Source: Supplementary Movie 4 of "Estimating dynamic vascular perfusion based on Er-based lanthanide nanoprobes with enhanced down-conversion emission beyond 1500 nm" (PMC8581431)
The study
The authors make erbium-based nanoparticles (Er-DCNPs) that emit near 1530 nm, inject them into the blood of living mice, and test whether near-infrared imaging can follow vessels and blood flow in models of peripheral artery disease.

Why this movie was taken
It belongs to the thrombosis experiments. In a mouse with skin removed over the femoral artery, filter paper soaked in ferric chloride was laid on the vessel for 5 min to induce a clot; an area of vessel necrosis was used for comparison. Er-DCNPs were injected intravenously, then urokinase, a clinical clot-dissolving drug, and the affected hindlimb region was filmed. Greyscale is probe emission (excitation 808 nm, InGaAs camera, 640 × 512 pixels); brighter means more probe signal. Single panel. No clock, scale bar or labels are visible in the supplied frames; frame interval, exact start relative to urokinase, and mouse strain are not stated for this movie. The thrombotic and necrotic areas are not marked in the supplied frames.

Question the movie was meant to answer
Does the probe signal in the vessels of the thrombotic and necrotic areas change after urokinase, and if so where and how?

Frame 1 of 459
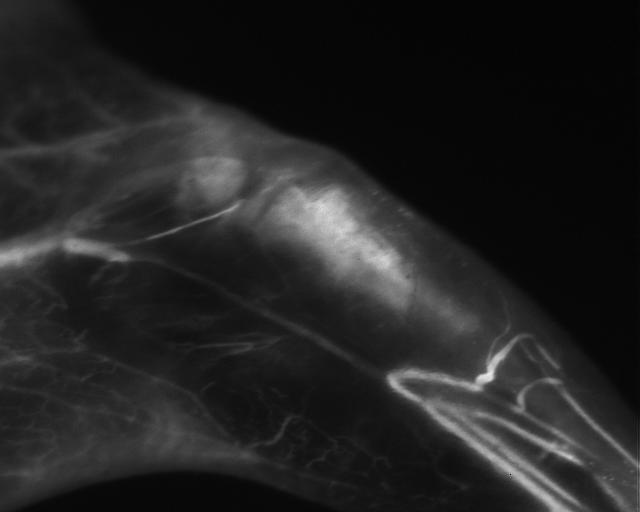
The mouse hindlimb normally receives blood through the femoral artery and its branches, which feed muscle capillary beds before veins running beside them drain back to the trunk. Ferric chloride injures the vessel wall from outside; in other work this oxidative damage exposes tissue factor and matrix, so platelets and fibrin build a clot. Urokinase converts plasminogen to plasmin, which cuts fibrin, so the experiment asks whether flow returns. A necrotic vessel, whose wall is itself destroyed, should respond less. The probe reports where labelled plasma has gone, not clot or flow directly.

The limb is already labelled but unevenly. A main vessel carries strong signal from the trunk, then drops abruptly beyond a bright stub to a thin, faint continuation along the limb. That step fits a narrowed or blocked lumen with probe-filled blood held upstream, though a deeper course or an artery–vein difference could also produce it. Distal vessels are bright, so labelled blood has reached them, perhaps through collaterals or before the block. The broad, vessel-free glow in mid-limb is probably probe leaked from damaged vessels or held in tissue such as bone marrow. One frame cannot show flow, and whether urokinase has begun acting is unknown.

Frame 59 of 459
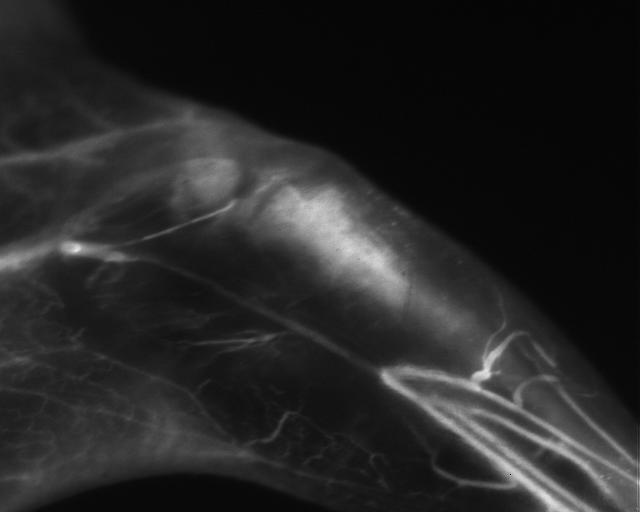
Labelled blood is still spreading through the distal limb, so the probe is in an early filling phase, and this weakens my earlier suggestion that those vessels might have filled before the block. A lower-leg vessel that ended at a bright tip now continues distally. A small looping tributary delivers labelled blood into the vessel beyond the bright knob, and from their junction the signal spreads both back to the knob and on toward the foot; two-way spread suggests little flow was washing through that stretch. A side branch, previously almost invisible, lit up partway along, and its front advanced until it joined the main distal vessel. Filling toward the larger vessel suggests a vein collecting blood that has crossed a capillary bed, though a collateral artery could look similar.

Upstream, labelled blood rises in the trunk-side vessel and collects at the stub's trunkward end, which brightens by about a third while the stretch just beyond it holds steady. Probe is probably gathering where flow is held up. The thin continuation stays faint, so the distal filling cannot be credited to urokinase; ordinary probe arrival by other routes would explain it.

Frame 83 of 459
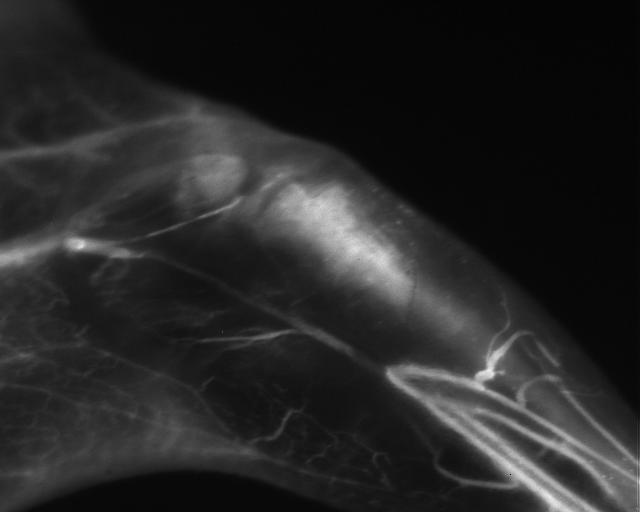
Labelled blood is now entering part of the faint main vessel between the stub and the distal network, probably through a muscle side branch rather than past the stub. The branch brightens where it meets the main vessel, and signal then extends from that junction toward the foot. The newly filled segment looks broader but has covered well under half the way to the bright bend, leaving a dim gap several vessel widths long.

If this is the femoral artery, a collateral may be refilling it beyond the block. If it is the vein, spread away from the trunk would mean backflow or sluggish mixing where outflow is impaired. The gap could hold clot, a narrowed lumen or simply unlabelled blood.

The stub and the vessel just beyond it change little, so upstream reopening is not evident. Urokinase may have loosened fibrin near the junction, but collateral arrival explains this local filling equally well. The broad mid-limb glow is stable, consistent with retained probe rather than fast-moving blood.

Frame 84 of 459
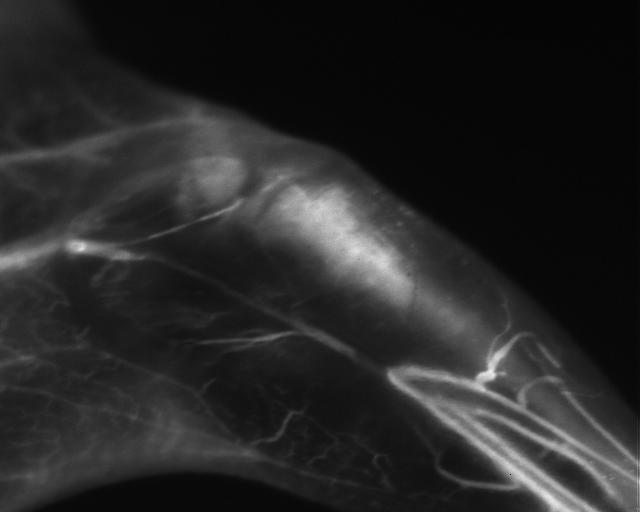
The limb's blood distribution does not visibly change across this single frame step. The stub still holds its bright trunkward end, the vessel beyond it stays faint, and the recently filled segment still stops short of the distal bend, so neither the suspected block nor the dim gap has opened.

What does change is tissue position. The stub, its side branches and the nearby thigh vessels shift together by a small amount, with less displacement toward the foot. A breath or slight muscle movement transmitted from the trunk probably causes this, since clot lysis or vessel dilation would alter individual vessels rather than carry neighbouring ones along intact.

The stub keeps its internal pattern as it moves, so its bright spot is probably a real local pool of labelled blood or probe held at the wall or clot. This step gives no evidence for or against urokinase action, because clot lysis and slow collateral filling could both progress too little to see between neighbouring frames.

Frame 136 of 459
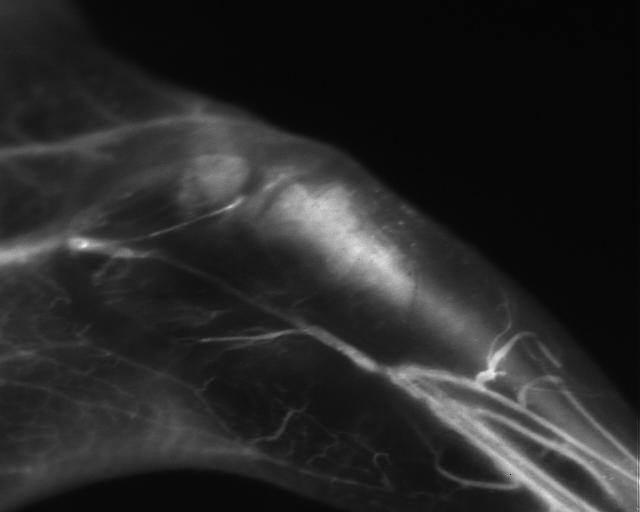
Labelled blood has now crossed the dim gap, so the vessel fed at the muscle-branch junction joins the distal network. The filled segment's tip advanced toward the foot, fast at first and then slowly, while the distal bend stayed in place, so the link formed from the thigh side. Unlabelled blood pushed ahead of the tip entered the vessel below the bend as darker parcels, which were carried footward by roughly a third of that vessel's width per frame. The bend and the vessel below it therefore turned mottled.

This shows flow away from the trunk and an open lumen holding slow, unlabelled blood, and weakens my suggestion of a fixed clot in the gap. Blood below the bend moves several times faster than the tip, so much of it probably arrives from the other distal vessel. Gradual fibrin loosening by plasmin could have helped, but the advance does not require it.

The stub's bright spot strengthens, and signal creeps a little way along a short branch just beyond it, while the main continuation stays faint. Collateral supply, or reversed flow if this is a vein, still explains the filling. The broad mid-limb glow is steady, with slight brightening toward the ankle.

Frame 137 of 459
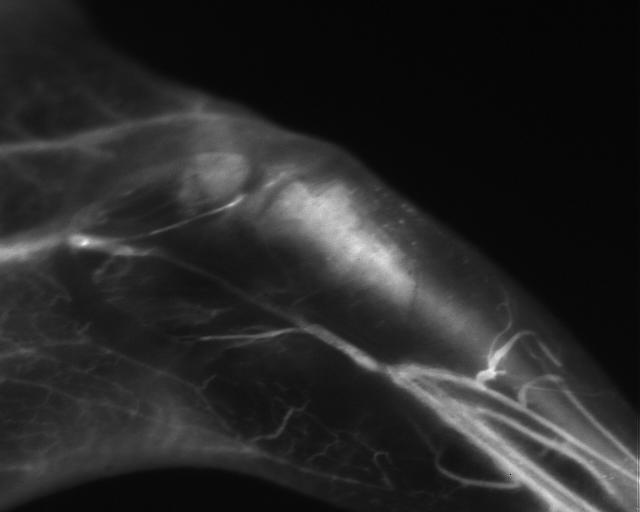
Labelled blood does not visibly redistribute over this single frame step. The thigh tissue again moves as a unit: the trunk-side main vessel, the stub with its small looping branch and the rounded glow nearby shift slightly together, while the lower-leg vessels move about a third as far. A second displacement that fades toward the foot fits movement passed down from the trunk rather than vessel dilation or a shifting clot. Such shifts have so far been sporadic rather than rhythmic, so a small muscle or postural movement now fits better than regular breathing.

The stub's bright spot travels with the wall around it and keeps its shape, so it is probably a pool of labelled blood or probe held in place, although steady flow through a wider segment could look the same. The continuation beyond it stays thin and faint, so the suspected block shows no reopening. The link made at the former gap persists. One step is too short to judge urokinase action.

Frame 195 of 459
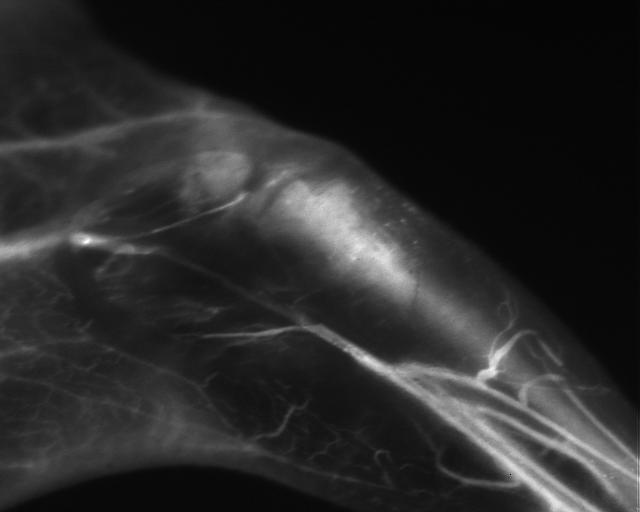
Labelled blood keeps moving footward through the reconnected vessel and builds up in a bright stretch just thighward of where the distal vessels meet, ending about twice as bright as the stretch near the muscle-branch junction. Parcels slide along this stretch by about one vessel width every ten frames, and much faster below the bend. The pinched join opens into a continuous channel and the mottled vessel below it clears, as expected once the unlabelled blood has been swept away.

Because blood is moving, the brightness step is not a stagnant pool. An unseen tributary joining there probably adds labelled blood; a shallower course or probe on the wall could also contribute. Flow away from the trunk fits an artery fed by a collateral, or a vein with reversed flow.

Fine branches near the ankle become slightly easier to see, probably still gaining probe. The stub's bright spot strengthens and its short branch fills a little further, but the continuation to the muscle-branch junction stays faint, so urokinase has not visibly reopened it. A compact bright spot is emerging within the mid-limb glow, perhaps probe taken up locally.

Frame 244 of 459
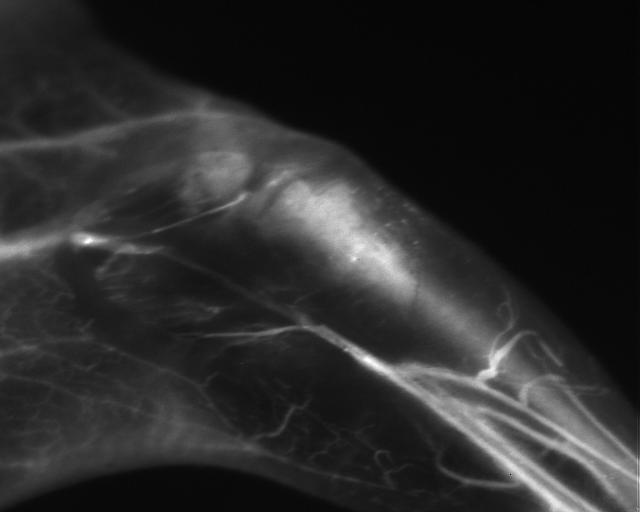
Labelled blood gathers a little further in the bright stretch just thighward of where the distal vessels meet. It strengthens by about a tenth over the first third or so of the interval and then stays in place, while the stretch back toward the muscle-branch junction remains grainy and less than half as bright.

The focus is stationary but its blood is not. Faint brighter and darker parcels still slide footward through it, covering a vessel width in roughly six frames, while the grains nearer the junction creep much more slowly. Faster flow from the focus onward fits my suggestion of an extra tributary joining there, although a shallower course or probe on the wall could also raise the signal. A clot filling this stretch is unlikely.

The connected distal network remains filled, so the former gap has not visibly closed again. The stub keeps its bright spot and its continuation stays faint, giving no sign that urokinase has reopened the suspected upstream block. The compact spot within the mid-limb glow strengthens in place, consistent with probe being captured there.

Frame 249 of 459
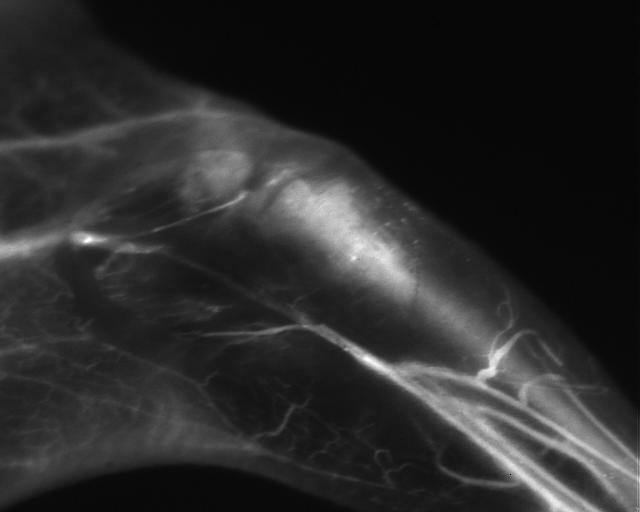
The limb's labelled blood does not visibly redistribute over these five frames. The thigh shifts slightly and comes back, a brief movement that leaves every vessel's pattern intact. The concentrated stretch in the reconnected vessel, just thighward of where the distal vessels meet, stays in place with the same extent. That is expected if slow footward flow keeps renewing it with equally labelled blood, because evenly labelled blood can flow without any visible change; wall-bound probe would look the same over so short a time.

The side toward the muscle-branch junction remains dimmer and uneven. The stub keeps its bright spot and its continuation stays faint, so urokinase has produced no visible reopening here, though fibrin could be thinning too slowly to show. The mid-limb glow keeps its outline and its compact bright spot.

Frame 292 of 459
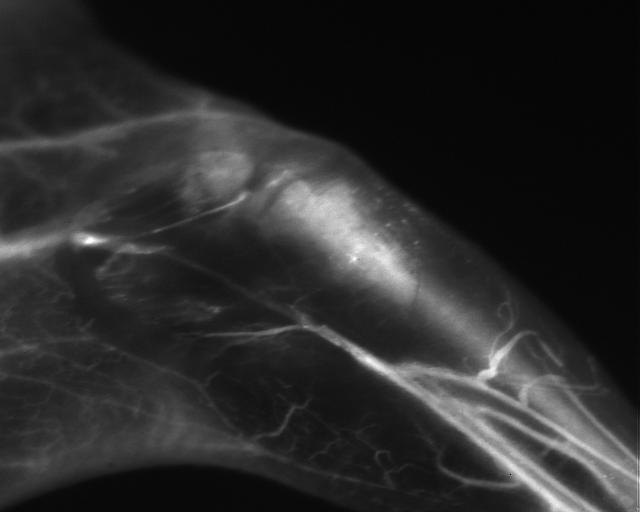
A small fixed bright point is growing at the edge of the reconnected vessel, roughly midway between the muscle-branch junction and the bright focus. It gains about a quarter in brightness while the grainy blood around it hardly changes. Because it stays put while neighbouring blood creeps past, it is probably probe accumulating on the wall, on a little adherent clot, or in a cell that has taken it up.

The focus just thighward of the distal vessels fades by about a twentieth. Faint footward movement is still detectable through it, so a slight fall in the labelled blood reaching it is enough to explain this. The vessel does not visibly widen or gain a new connection, so clot dissolution is not needed.

The distal network stays filled and stable, so labelled supply and drainage there are probably near balance. The stub's bright spot lengthens slightly toward the foot, while its continuation stays faint, so urokinase still shows no visible reopening upstream. The compact spot within the mid-limb glow keeps strengthening.

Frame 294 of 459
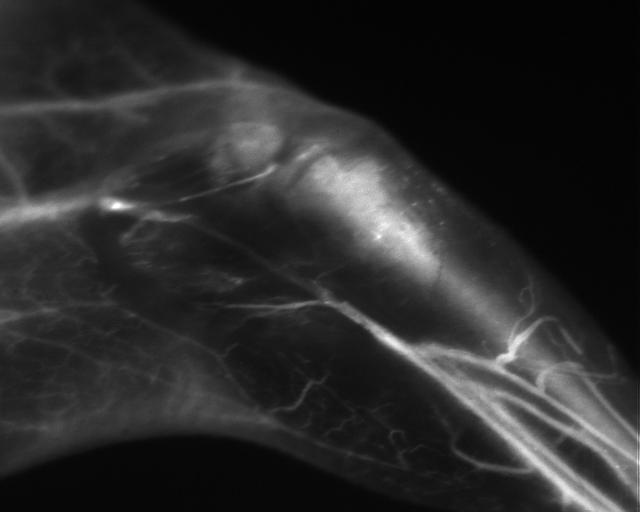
The limb moves abruptly as a whole, while its blood distribution stays essentially the same. The stub, thigh vessels and mid-limb glow shift together, much farther than in the earlier small displacements and again less toward the foot, as expected if the distal limb is better restrained than the thigh. Both positions overlap in the middle frame, so the brief doubled vessels are not new channels. The movement was fast; a muscle twitch, a body shift under anaesthesia or handling could cause it, though a recording break is possible. It is probably too large for an ordinary breath.

The stub's bright spot and the brighter stretch of the reconnected vessel both travel with their vessels and keep their shapes. A jolt therefore did not visibly dislodge the labelled blood or probe there. The branch appearing on the trunk side was probably carried into view rather than newly perfused. The continuation beyond the stub remains faint, giving no sign of urokinase-driven reopening.

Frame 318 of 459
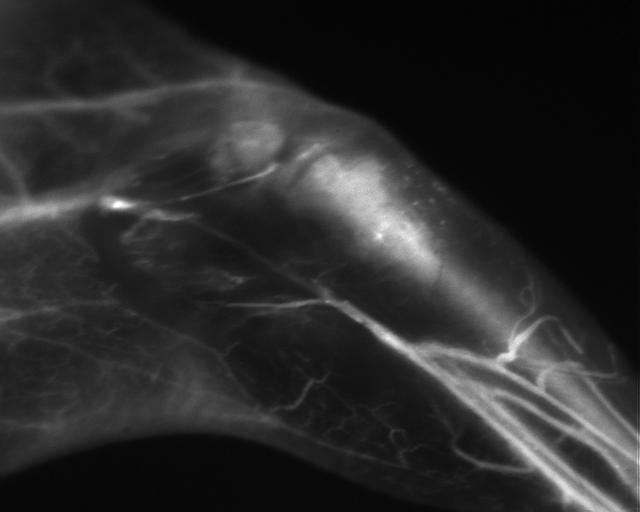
Blood in the reconnected vessel is still moving footward. Brighter and darker parcels slide through the bright focus just thighward of the distal vessels, covering about one vessel width in six frames. The far end of the focus dims slightly, so the bright stretch looks shorter. The changing brightness of these parcels probably reflects small variations in how much labelled blood each feeding branch delivers.

Closer to the muscle-branch junction, the small fixed bright point at the vessel edge keeps growing, which makes that stretch look patchier. The vessel's width hardly changes, so wall spasm is unlikely. Probe held on the wall or on adherent clot, or taken up by a cell there, fits best.

The distal network stays filled, so the link has not visibly closed. The stub's bright spot extends a little further toward the foot, but its continuation stays faint. Flow through the lower vessel shows that this stretch is open; it does not show that urokinase opened it, and the upstream block shows no visible reopening.

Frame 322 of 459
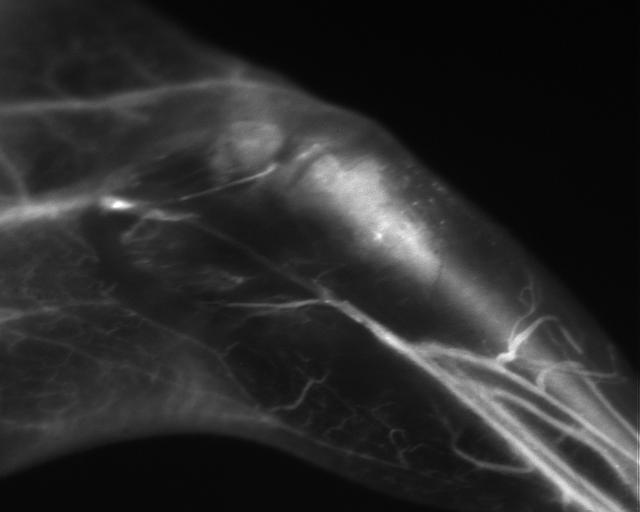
The limb makes a brief movement and returns to its earlier position, while its blood distribution does not visibly change. The stub, mid-limb glow and reconnected vessel shift together early in the interval, stay displaced for a couple of frames, then return, with both positions overlapping during the outward step. This reversal fits a breath or brief muscle contraction better than lasting repositioning of the leg.

The reconnected vessel looks smoother in the overlapped frame, then shows its small bright point and bright focus again in the same places. The point stays with the wall through the movement, as expected of probe held there rather than carried in the blood. Movement blur can hide such fine features for a frame, but does not account for the point's gradual growth.

The stub keeps its bright spot and its continuation remains faint, so urokinase has produced no visible reopening of the suspected block. The mid-limb glow moves with the tissue, consistent with retained probe.

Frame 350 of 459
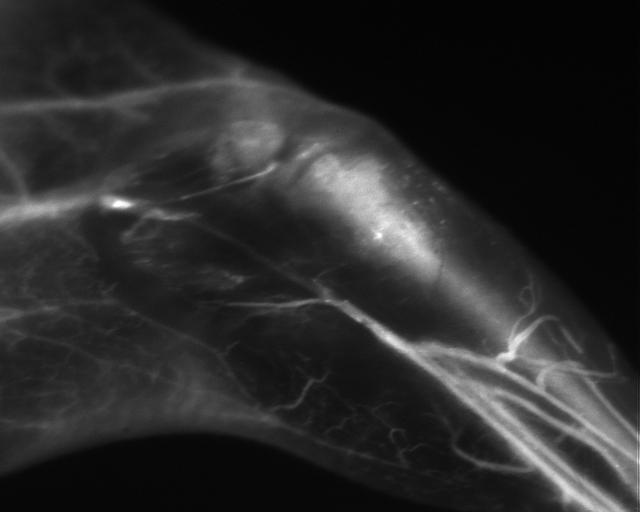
The small bright point at the edge of the reconnected vessel grows brighter still, so the unchanged stretch between it and the bright focus now reads as a dim notch. The notch is therefore not a new parcel of unlabelled blood or a fresh constriction: its brightness and the vessel's width hold nearly steady, while its neighbour gains probe. Continued capture of probe on the wall, on adherent clot or by a cell is the likely cause.

The focus just thighward of the distal vessels keeps nearly the same brightness. Faint parcels still slip footward through it early in the interval, so blood is probably passing the point and the notch without being stopped. The distal network stays filled.

The stub's bright spot also intensifies at its footward side, as if probe were collecting against the suspected block, but its continuation stays faint. Urokinase has still produced no visible upstream reopening. The compact spot in the mid-limb glow persists, again fitting retained probe.

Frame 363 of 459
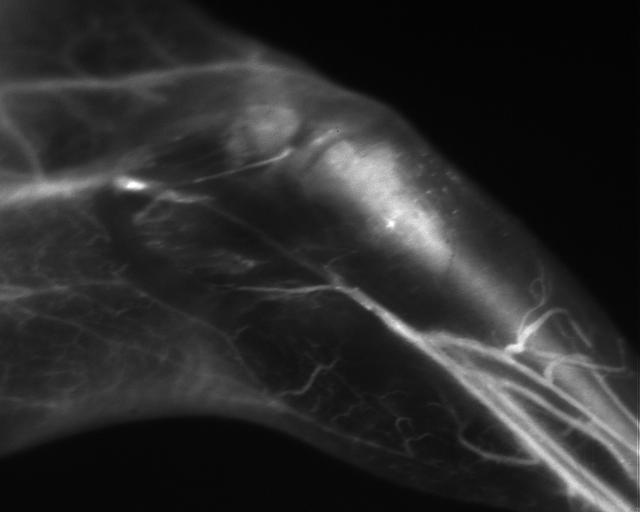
The thigh is displaced abruptly at the end of the interval, after a still period, while the limb's blood distribution stays essentially the same. The stub, the main vessel and the mid-limb glow are carried together, and the ankle vessels move less than half as far, so the tissue probably swung about a better-restrained foot. A twitch or body shift under anaesthesia fits better than a vascular response, though handling or a break in recording could look similar. Whether the limb will return is not yet visible.

Before the shift, the reconnected vessel keeps its bright focus, and the small bright point beside the dim notch gains very slightly. Point and notch then travel with the vessel. Something fixed to the wall, such as adherent clot or captured probe, would behave this way; a freely passing parcel of blood would not stay in place so long.

The stub's bright spot also survives the movement and its continuation stays faint, so urokinase still shows no visible upstream reopening.

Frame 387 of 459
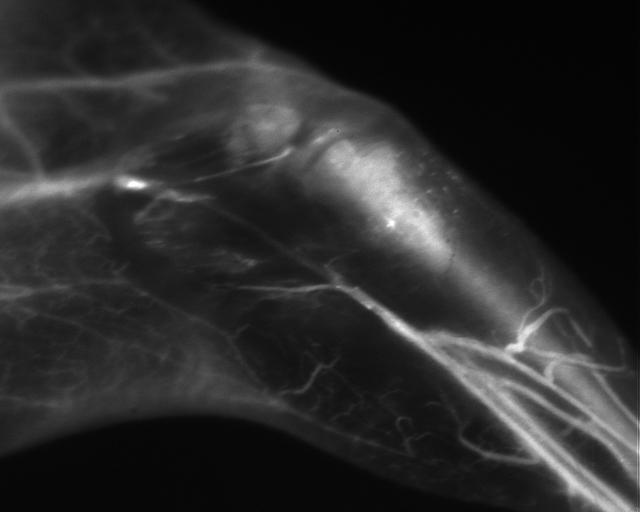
The limb's labelled blood stays essentially where it was, and the thigh remains in its new position throughout the interval. The lack of a return makes a breath or transient twitch unlikely as the cause of the last jump. A lasting body shift, handling or a break in recording fits better.

With the tissue still, the reconnected vessel keeps its bright focus and its small bright point, which gains slightly beside the unchanged notch. A point that persists and slowly brightens in one place supports probe held on the wall, on adherent clot or in a cell. It does not mean that the surrounding blood has stopped: earlier parcels slid past, and evenly labelled blood moves without leaving a trace. Flow cannot be read either way in this interval. The ankle and lower-leg vessels stay evenly filled.

The stub's bright spot, its faint continuation and the mid-limb glow also persist. Urokinase therefore still shows no visible upstream reopening, although fibrin could be dissolving without yet admitting more labelled blood.

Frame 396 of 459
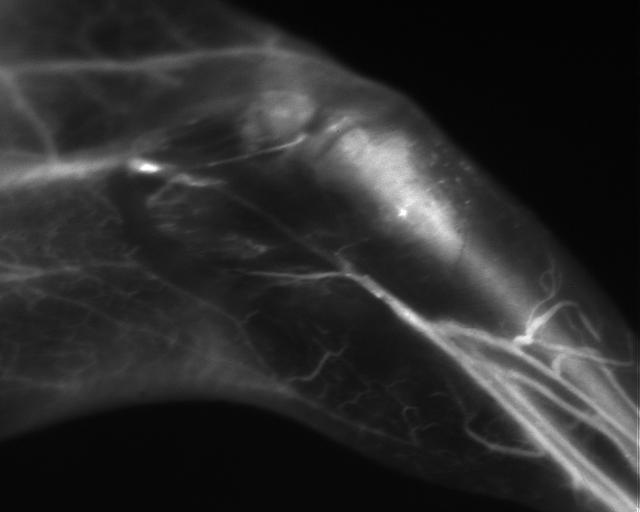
The limb shifts abruptly again early in the interval and stays in its new position, while its blood distribution remains essentially unchanged. The stub, thigh vessels, mid-limb glow and ankle vessels move in the same direction. The ankle moves less than half as far as the stub but still clearly, so the foot is only partly restrained. A lasting body shift under anaesthesia or handling fits better than a breath, which should reverse; the vessels themselves neither widen nor rearrange.

The reconnected vessel carries its bright focus, its small bright point and the notch beside it with it, and they persist once the tissue settles. Surviving another jolt further favours a point held at the wall, such as adherent clot or captured probe, over a freely passing parcel.

The stub's bright spot and faint continuation also persist, so urokinase still shows no visible upstream reopening. The mid-limb glow keeps its shape, again consistent with retained probe.

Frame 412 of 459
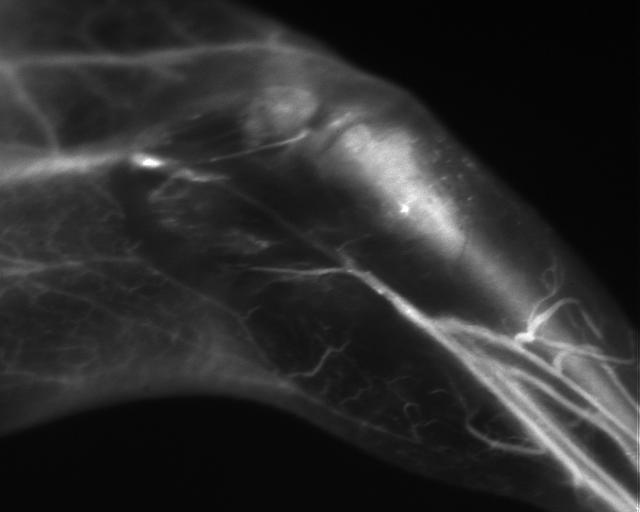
The limb's labelled blood keeps its overall layout while the tissue moves in a few small steps. Each step partly rebounds in the next frame, but the thigh ends slightly displaced and the stub moves more than the ankle vessels, so this is probably a settling posture rather than breathing. Blood in the reconnected vessel has not stopped: a dimmer parcel and then a brighter one slide footward through the bright focus, past the fixed point and notch, so that stretch remains open.

The mid-limb glow also keeps its outline, its small bright spot and the dark bands between it and the rounded glow nearby. Its elongated shape, tapering along the shin toward the ankle, fits tibial marrow, with the bands perhaps marking the growth plate or knee joint. In other work, erbium nanocrystals collect in marrow macrophages and endothelial cells (PMC10562434), so I now favour marrow over leakage from damaged vessels.

The stub's faint continuation has not gained signal, so urokinase shows no visible upstream reopening.

